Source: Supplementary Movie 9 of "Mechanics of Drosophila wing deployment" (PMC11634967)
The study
The authors combine imaging, mechanical tests and modelling to study how the folded wings of newly emerged Drosophila melanogaster deploy in the minutes after the fly leaves the pupal case.

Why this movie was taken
It is one of the mechanical tests used to measure wing material properties. A folded wing was dissected from a newly emerged wild-type (Oregon-R) fly. Its proximal end is glued to a motorized stage that moves at a constant 10 µm/s; its distal end is glued to a rigid fibre connected to a load sensor. The paper does not say which side of the image is which end. A water tank nearby limits drying. The view is a single greyscale panel without fluorescent markers; the authors tracked a longitudinal vein in such tests to measure tissue length. The movie opens with a title card. A clock is printed at top left (02:00 in the last frame, probably min:s). Scale bar 500 µm.

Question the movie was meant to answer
How do the shape and length of a dissected folded wing change when it is pulled from its two ends at constant speed?

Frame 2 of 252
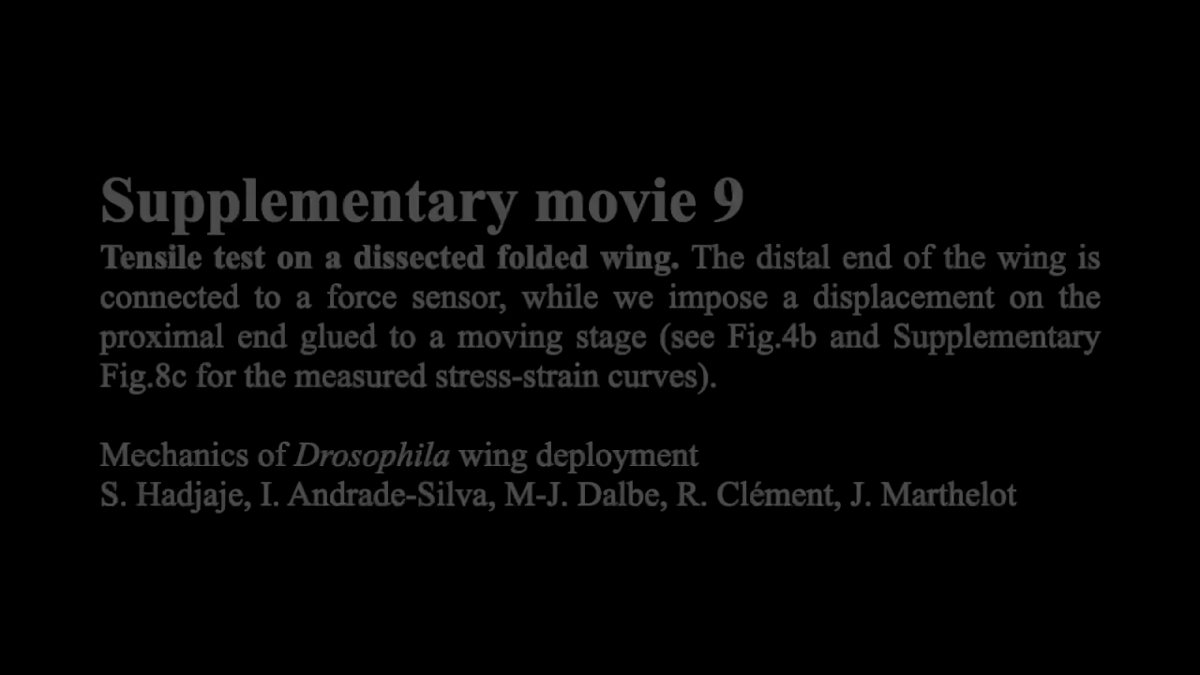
The system is the wing of a newly emerged fly, still folded as it was inside the pupal case. From other work, it is a flattened sac of two epithelial sheets, dorsal and ventral, each covered by the cuticle it has secreted. Veins run through it as hemolymph-carrying channels. After emergence the fly raises its hemolymph pressure by contracting the abdomen and swallowing air, and fluid driven into the wing spreads it within minutes. The cuticle must be soft enough to deform then; bursicon signalling later promotes tanning and stiffening, and the epithelial cells are cleared so that the two cuticles can bond.

Dissection cuts the wing off from that hydraulic drive. A stage pulling the proximal end at 10 µm/s supplies the load instead, while the sensor at the distal end reads the resisting force. The test therefore asks how much of the lengthening comes from opening folds, which should probably cost little force, and how much from stretching the tissue, including the cuticle and perhaps its fine wrinkles. Tracking a longitudinal vein helps separate the two.

This frame is only the title card, so the wing's starting folds, length and any slack cannot yet be judged.

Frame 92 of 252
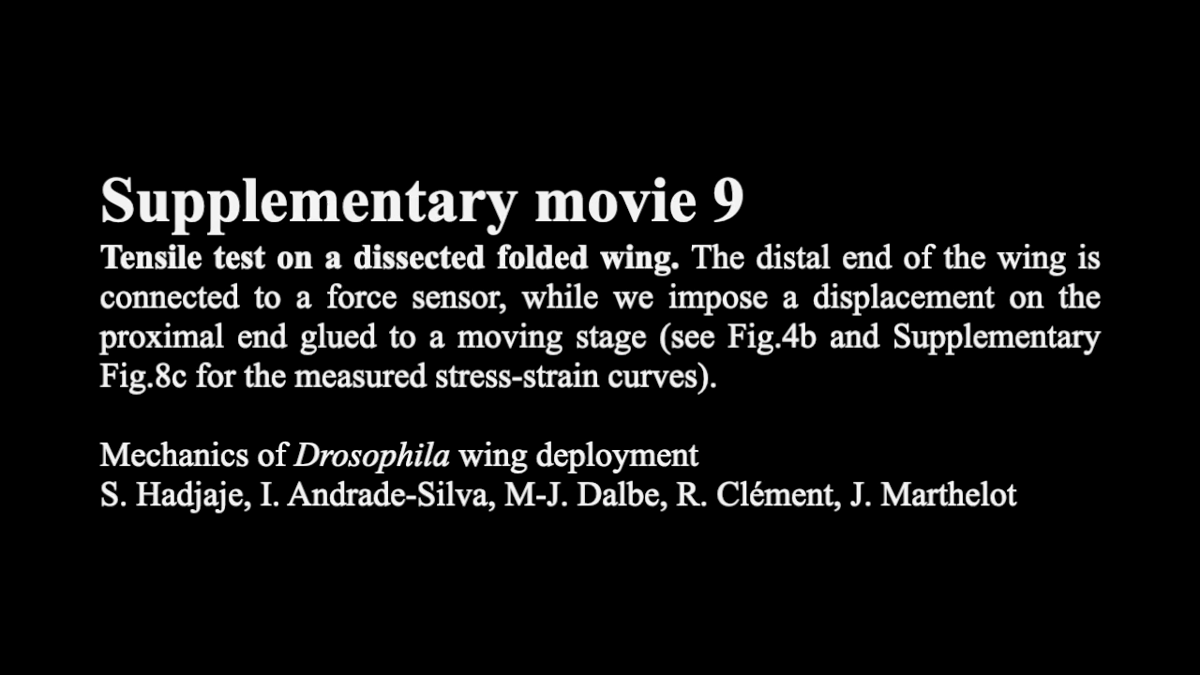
The wing has not yet come into view: the title card is still showing, so these frames say nothing about its folds, its length or its response to load. No time in the pulling test can be counted from this stretch either, and the elapsed stretch will have to be read from the printed clock once the wing appears.

The card does confirm the loading arrangement, with the proximal end displaced and the distal end held at the force sensor. Because the wing is pulled along one axis, the test probably differs from natural deployment, in which internal hemolymph pressure loads the sheets in both length and width. A pulled wing could therefore lengthen without broadening, or even narrow, and that is worth watching for once the tissue is visible.

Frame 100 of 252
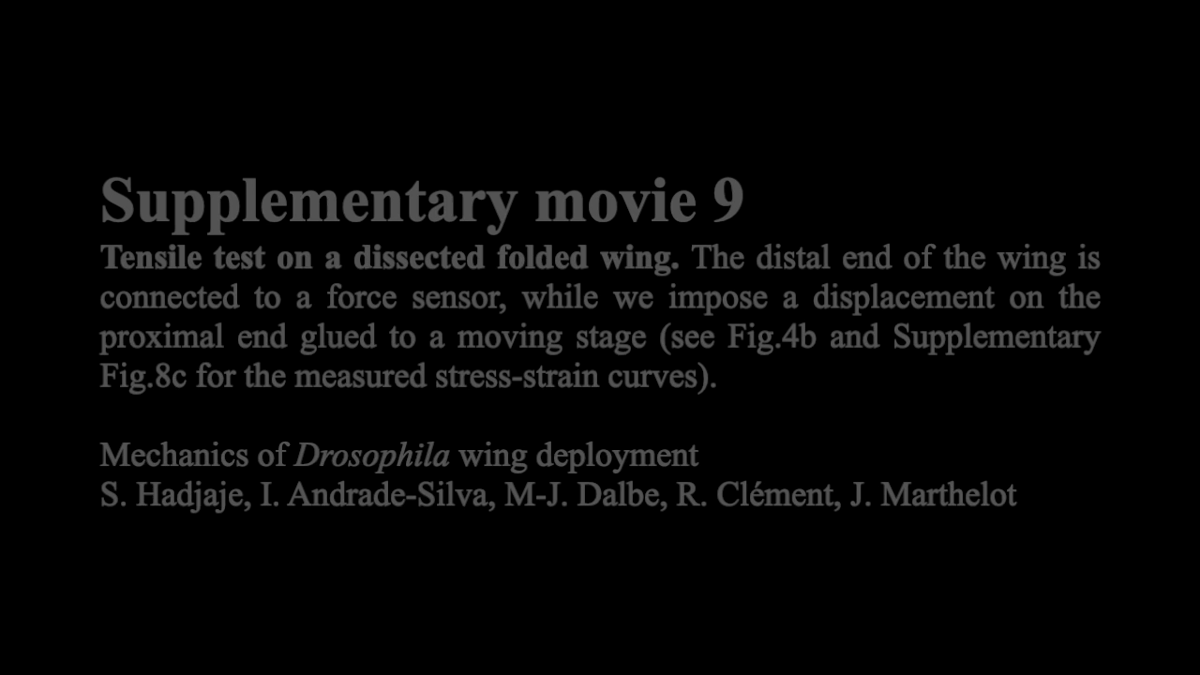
The wing is still out of view: the title card is only fading out, so the tissue has shown no response to load yet and the earlier notes stand.

One expectation can be set before it appears. If the printed clock is in minutes and seconds and the stage pulls throughout, the proximal end will have been displaced by about 1.2 mm at 02:00. That is large compared with an adult wing, which is known to be roughly 2 mm long, so the folded wing would have to lengthen substantially, unless slack or a slipping glue joint takes up part of the travel. Soft, untanned cuticle and its living epithelium are probably viscoelastic, so the resisting force should depend on pulling speed as well as on extension. A constant speed makes that contribution easier to interpret.

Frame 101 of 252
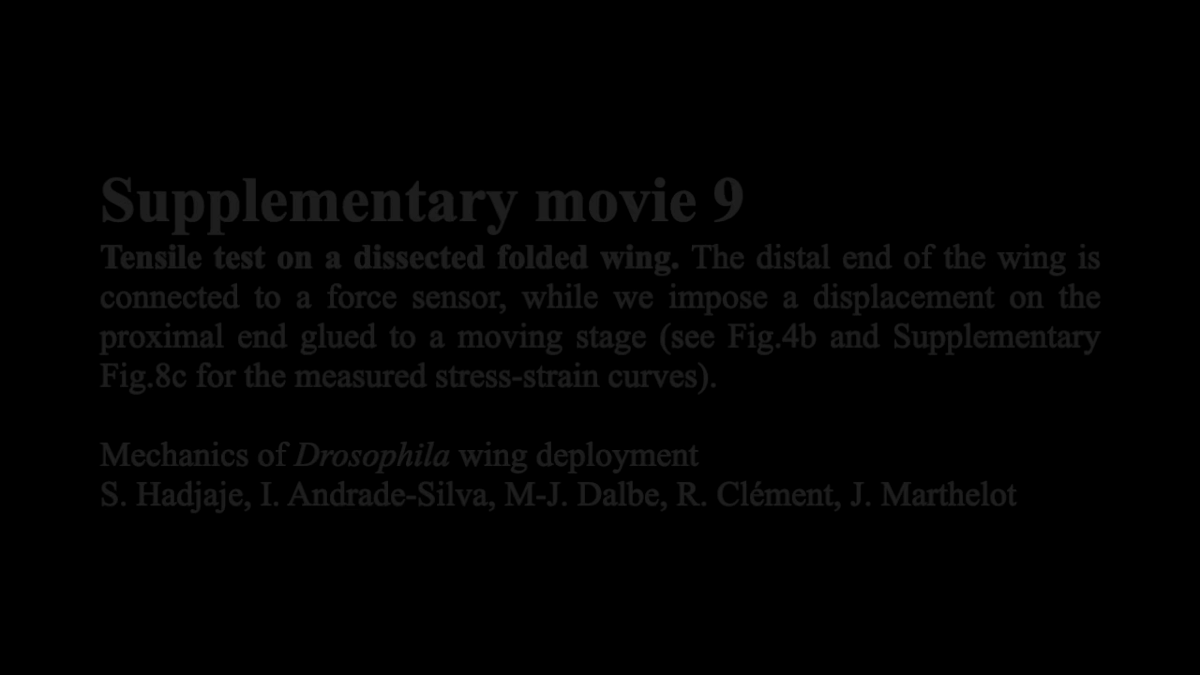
The wing is still not in view. Only the title card's fade continues, so this interval shows nothing of the tissue's folds, length or resistance, and the expectations set earlier remain untested.

When the wing appears, its first frame will matter most, because it sets the reference state. If the wing starts slack or loosely creased, the early stage travel should probably straighten the tissue at little force before the cuticle and epithelium are stretched. If it starts taut, the vein should lengthen from the outset. Comparing vein length with the distance between the glued ends should help tell these apart.

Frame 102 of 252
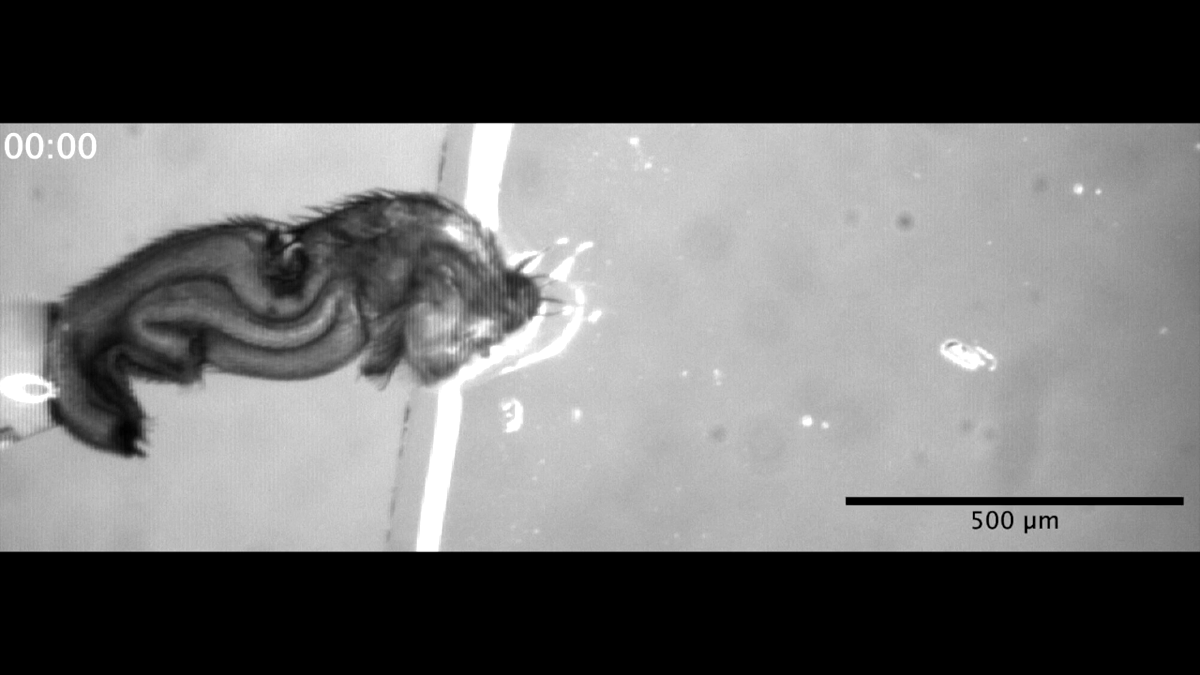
The wing is now in view at 00:00, still holding its pupal folds with no hemolymph pressure to open them. It spans about 0.7 mm between its attachments, well short of the roughly 2 mm adult length. Its bristled margin is arched, and the dark bands inside, probably veins and stacked fold edges, run in an S-shaped course. Near the narrow support the blade bends sharply and its free end turns back. That support is probably the sensor fibre at the distal end. The thicker, large-bristled end in glue on the broad plate looks like the hinge, and so probably the proximal, moving end.

The tissue therefore holds spare length in its bends and folds, so early pulling should probably straighten and unfold it before the cuticle and epithelium stretch much. A vein's curved path is already longer than the gap between the ends, so that gap alone would overstate tissue strain. This single frame shows no response to load yet.

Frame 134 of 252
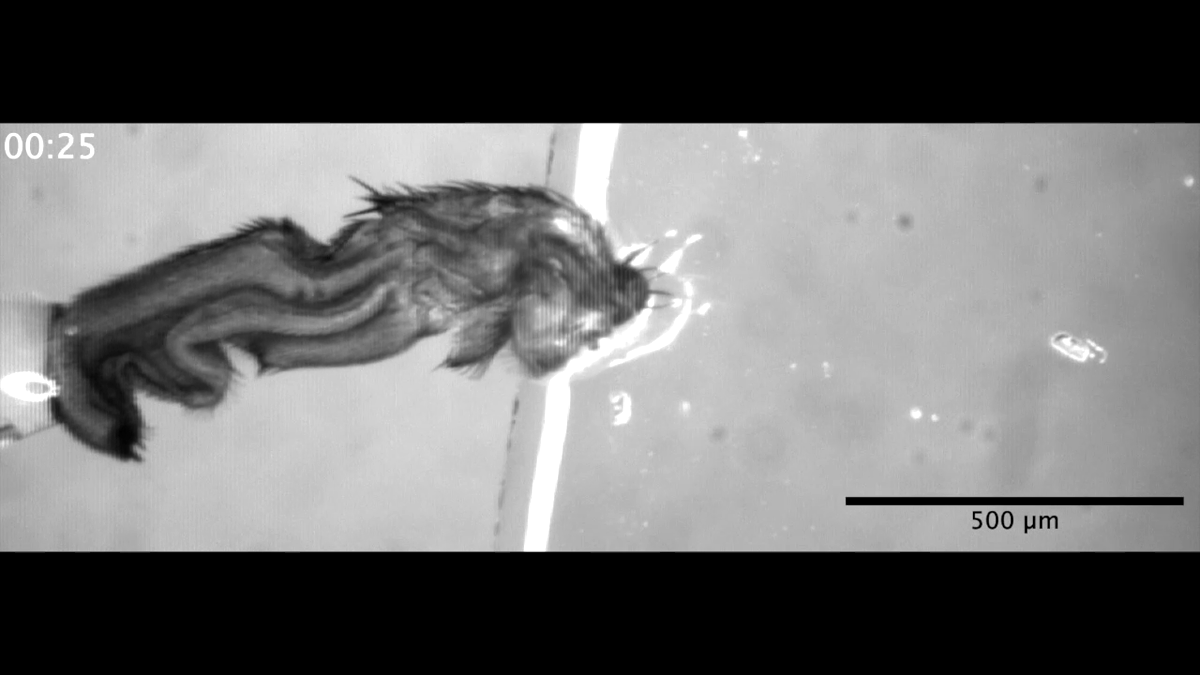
The wing is lengthening mainly by giving up its folds. It stays still for roughly the first 6 s, then the plate carries the hinge away at about 8 µm/s on average, fastest at first, while the other end stays fixed, which supports the earlier guess about which end is proximal. By 00:25 the span has grown from about 0.72 to 0.88 mm, roughly a fifth.

Opening is uneven. The deep tuck in the bristled margin spreads into a shallow notch and frees its bristles. Within seconds of the start a cleft also parts on the opposite edge nearer the fixed end, so both edges yield almost together, and the S-shaped bands then begin to straighten. Tissue between hinge and blade draws out and shows its creases, whereas the glued hinge mostly just moves along and the distal tip stays hooked.

Bending soft cuticle open probably costs less force than stretching it, so the sharpest, loaded creases yield first. Some stretch may already contribute, but only vein length could show it.

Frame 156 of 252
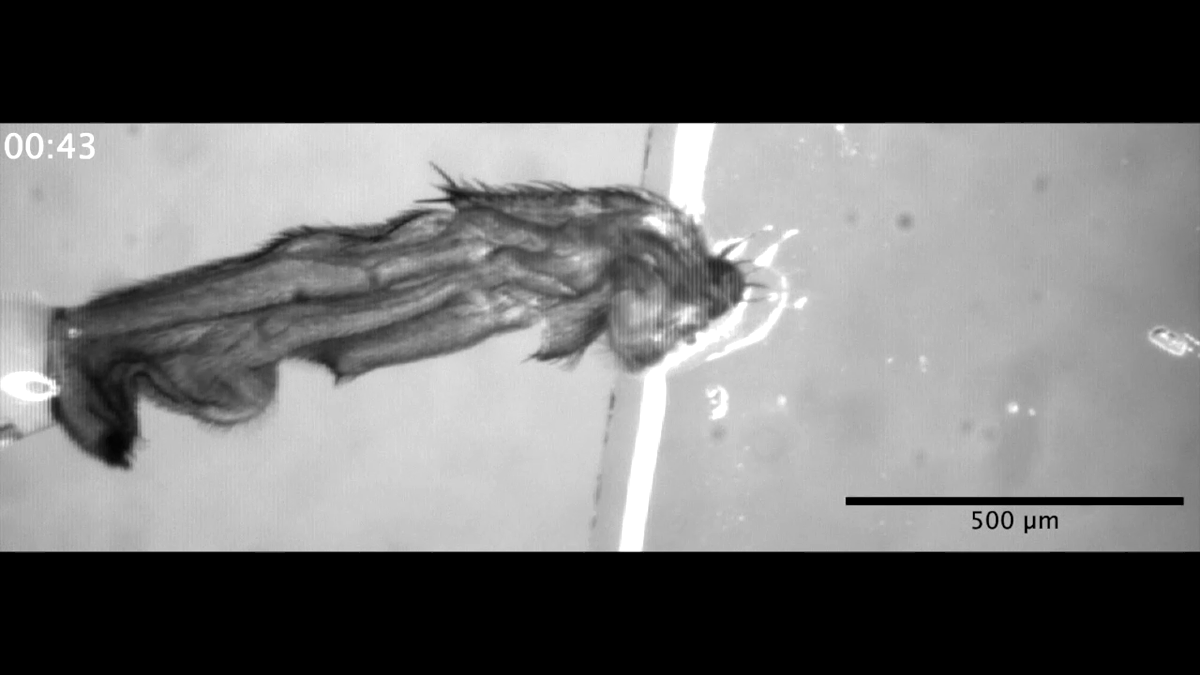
The wing keeps lengthening by pulling out its folds, and that reserve is now running low along the blade's bristled margin. The span grows from about 0.88 to 1.02 mm, roughly 40% above the start, as the plate moves steadily at about 8 µm/s by clock and scale bar.

The blade supplies most of this gain. The segment between the fixed end and the large marginal bristles adds about 0.11 mm, while the hinge side adds only about 0.03 mm. The notch in the margin flattens and the S-shaped bands become nearly parallel lengthwise, so tension probably now runs along this side, where veins and cuticle may begin to stretch. On the opposite edge, the cleft widens and a tight loop relaxes into a rounded, hair-fringed lobe. The hooked tip barely changes, probably because it lies off the line of pull.

The blade has not clearly broadened, as expected for uniaxial load without hemolymph pressure.

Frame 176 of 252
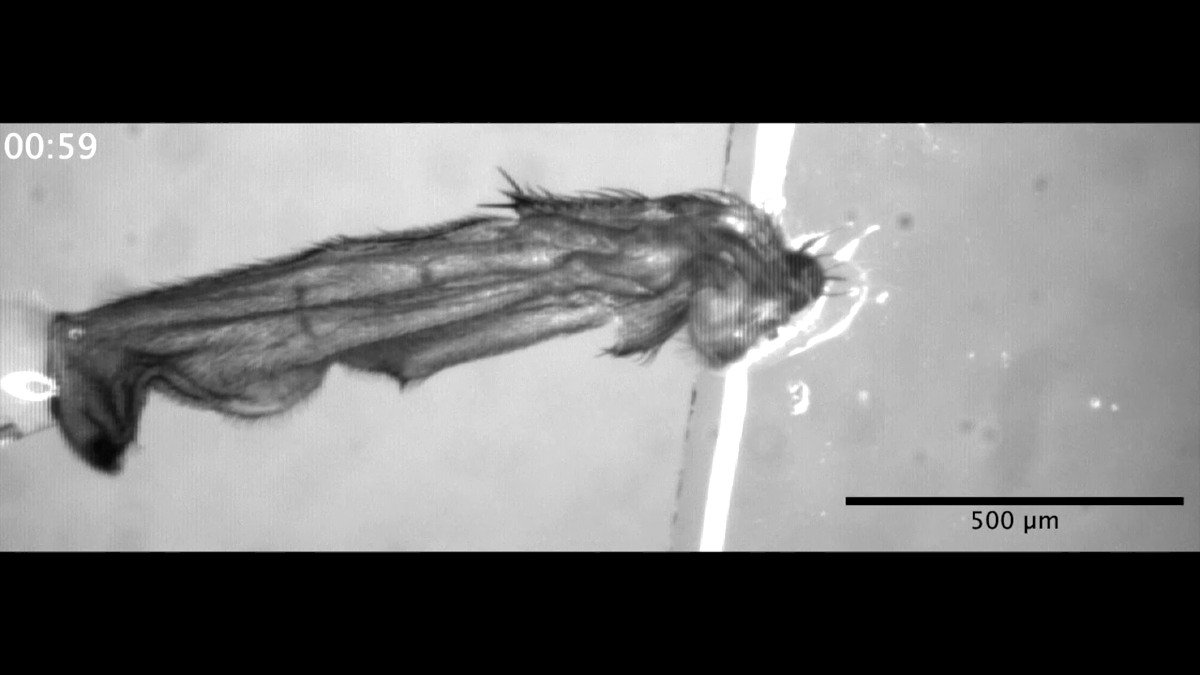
The wing is now using up the last visible slack along its bristled margin, and some of the load probably begins to pass into lengthwise extension of the straightened blade. From 00:43 to 00:59 the span grows steadily from about 1.02 to 1.14 mm, nearly 60% above the start. The margin's remaining undulations flatten into an almost straight edge. Its stout bristles suggest this is the anterior margin.

Two short dark bands across the blade have become clearer, probably the crossveins, and they move apart by only about 6%, half as much as the whole span. Most of the new length lies distal to both of them, where tissue lengthens by about a fifth: there the rounded posterior lobe is drawn out and flattens, so unfolding still supplies more than half of the gain. The hinge side adds only about 0.02 mm, and its thick folds and the hair-fringed flap beside them, perhaps the alula, mostly ride along with the plate.

The distal hook is still pleated, so it and the posterior folds hold tissue that this pull does not spread sideways.

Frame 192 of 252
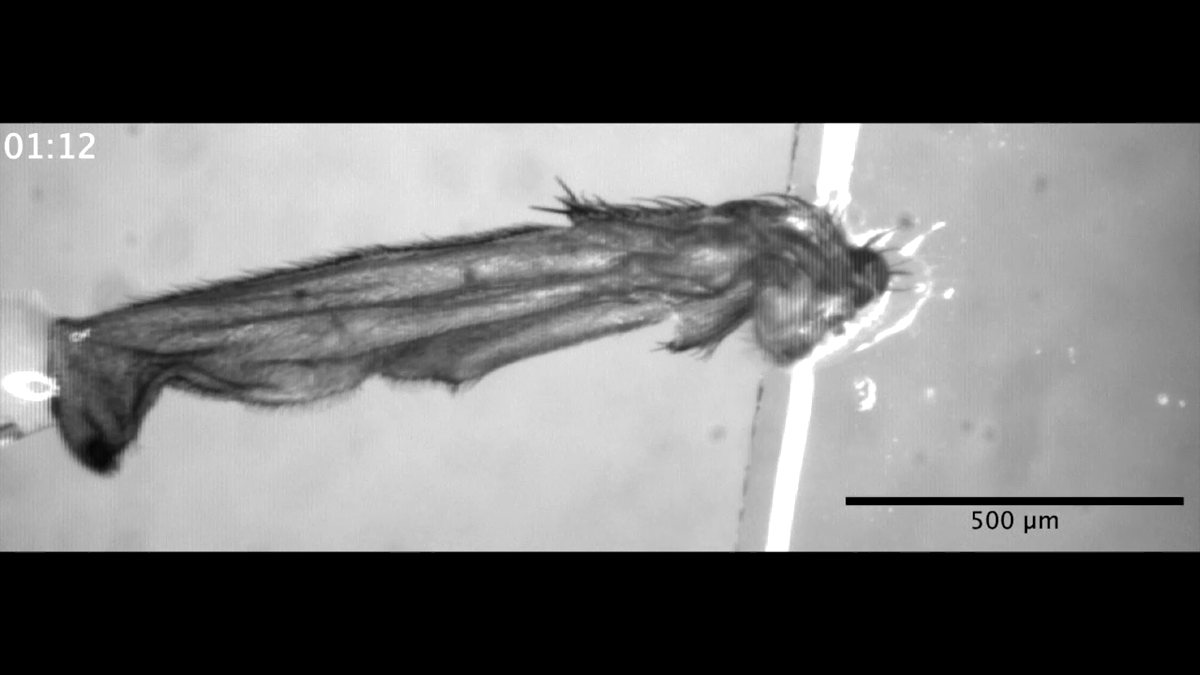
The wing probably now lengthens partly by stretching its straightened blade, while folds near the fixed end still supply about half of the gain. From 00:59 to 01:12 the hinge travels another 0.1 mm, at about 7.5 µm/s, taking the span to about 1.23 mm, roughly 70% above the start. The anterior margin was already nearly straight, yet the two probable crossveins still separate by around 8%, much like the whole span. A dark spot beside the distal one stays put and is probably dirt, not tissue. Between straightened landmarks, that gain suggests real strain in cuticle and veins, or the flattening of wrinkles too fine to see here; the study reports cell-scale cuticle wrinkles with enough surface to flatten without stretching.

Tissue distal to both crossveins lengthens by about 13%. The posterior lobe is drawn up toward the blade and narrows slightly there, with no broadening elsewhere. The distal hook is now opening too: its inner pleats fade and the angle between hook and blade widens, so tension does reach it. The folded hinge barely deforms, adding only about 0.01–0.02 mm.

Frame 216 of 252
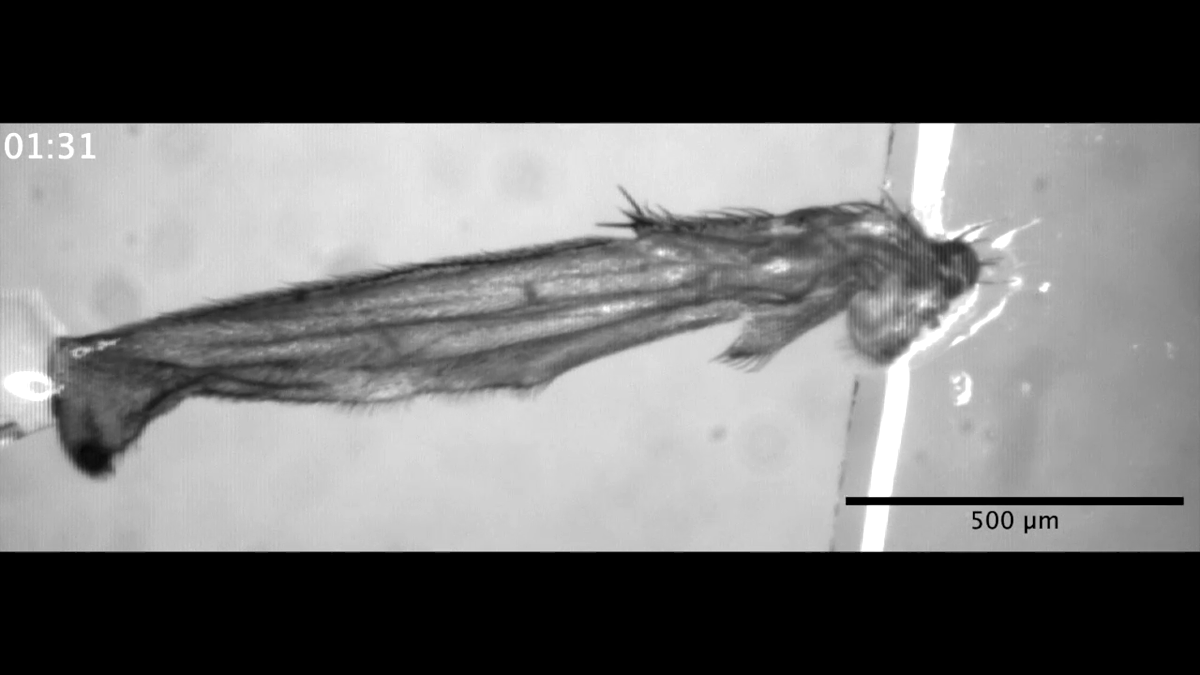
The wing is still lengthening steadily, and its hinge region is now yielding more than before. From 01:12 to 01:31 the plate pulls the hinge about 0.14 mm farther, at roughly 7 µm/s, and the span reaches about 1.37 mm, about 90% above the start. The segment proximal to the large marginal bristles adds about 0.04 mm. The flap I called a possible alula no longer rides with the plate: it lags behind, and the crease between it and the rounded basal lobe opens. As the blade straightens, its rising tension probably reaches these thicker folds.

The probable crossveins separate by only about another 6%, so the straightened blade is still extending, but less than the whole wing, while its posterior lobe flattens further.

The part distal to both crossveins lengthens most, about 18%, and gives more than half of the total gain. There the hook's remaining inner pleats smooth out, its angle with the blade opens into a fan, and the anterior edge slides along the fixed grip. Unfolding and slip therefore feed much of this length, which should not be read as cuticle strain alone.

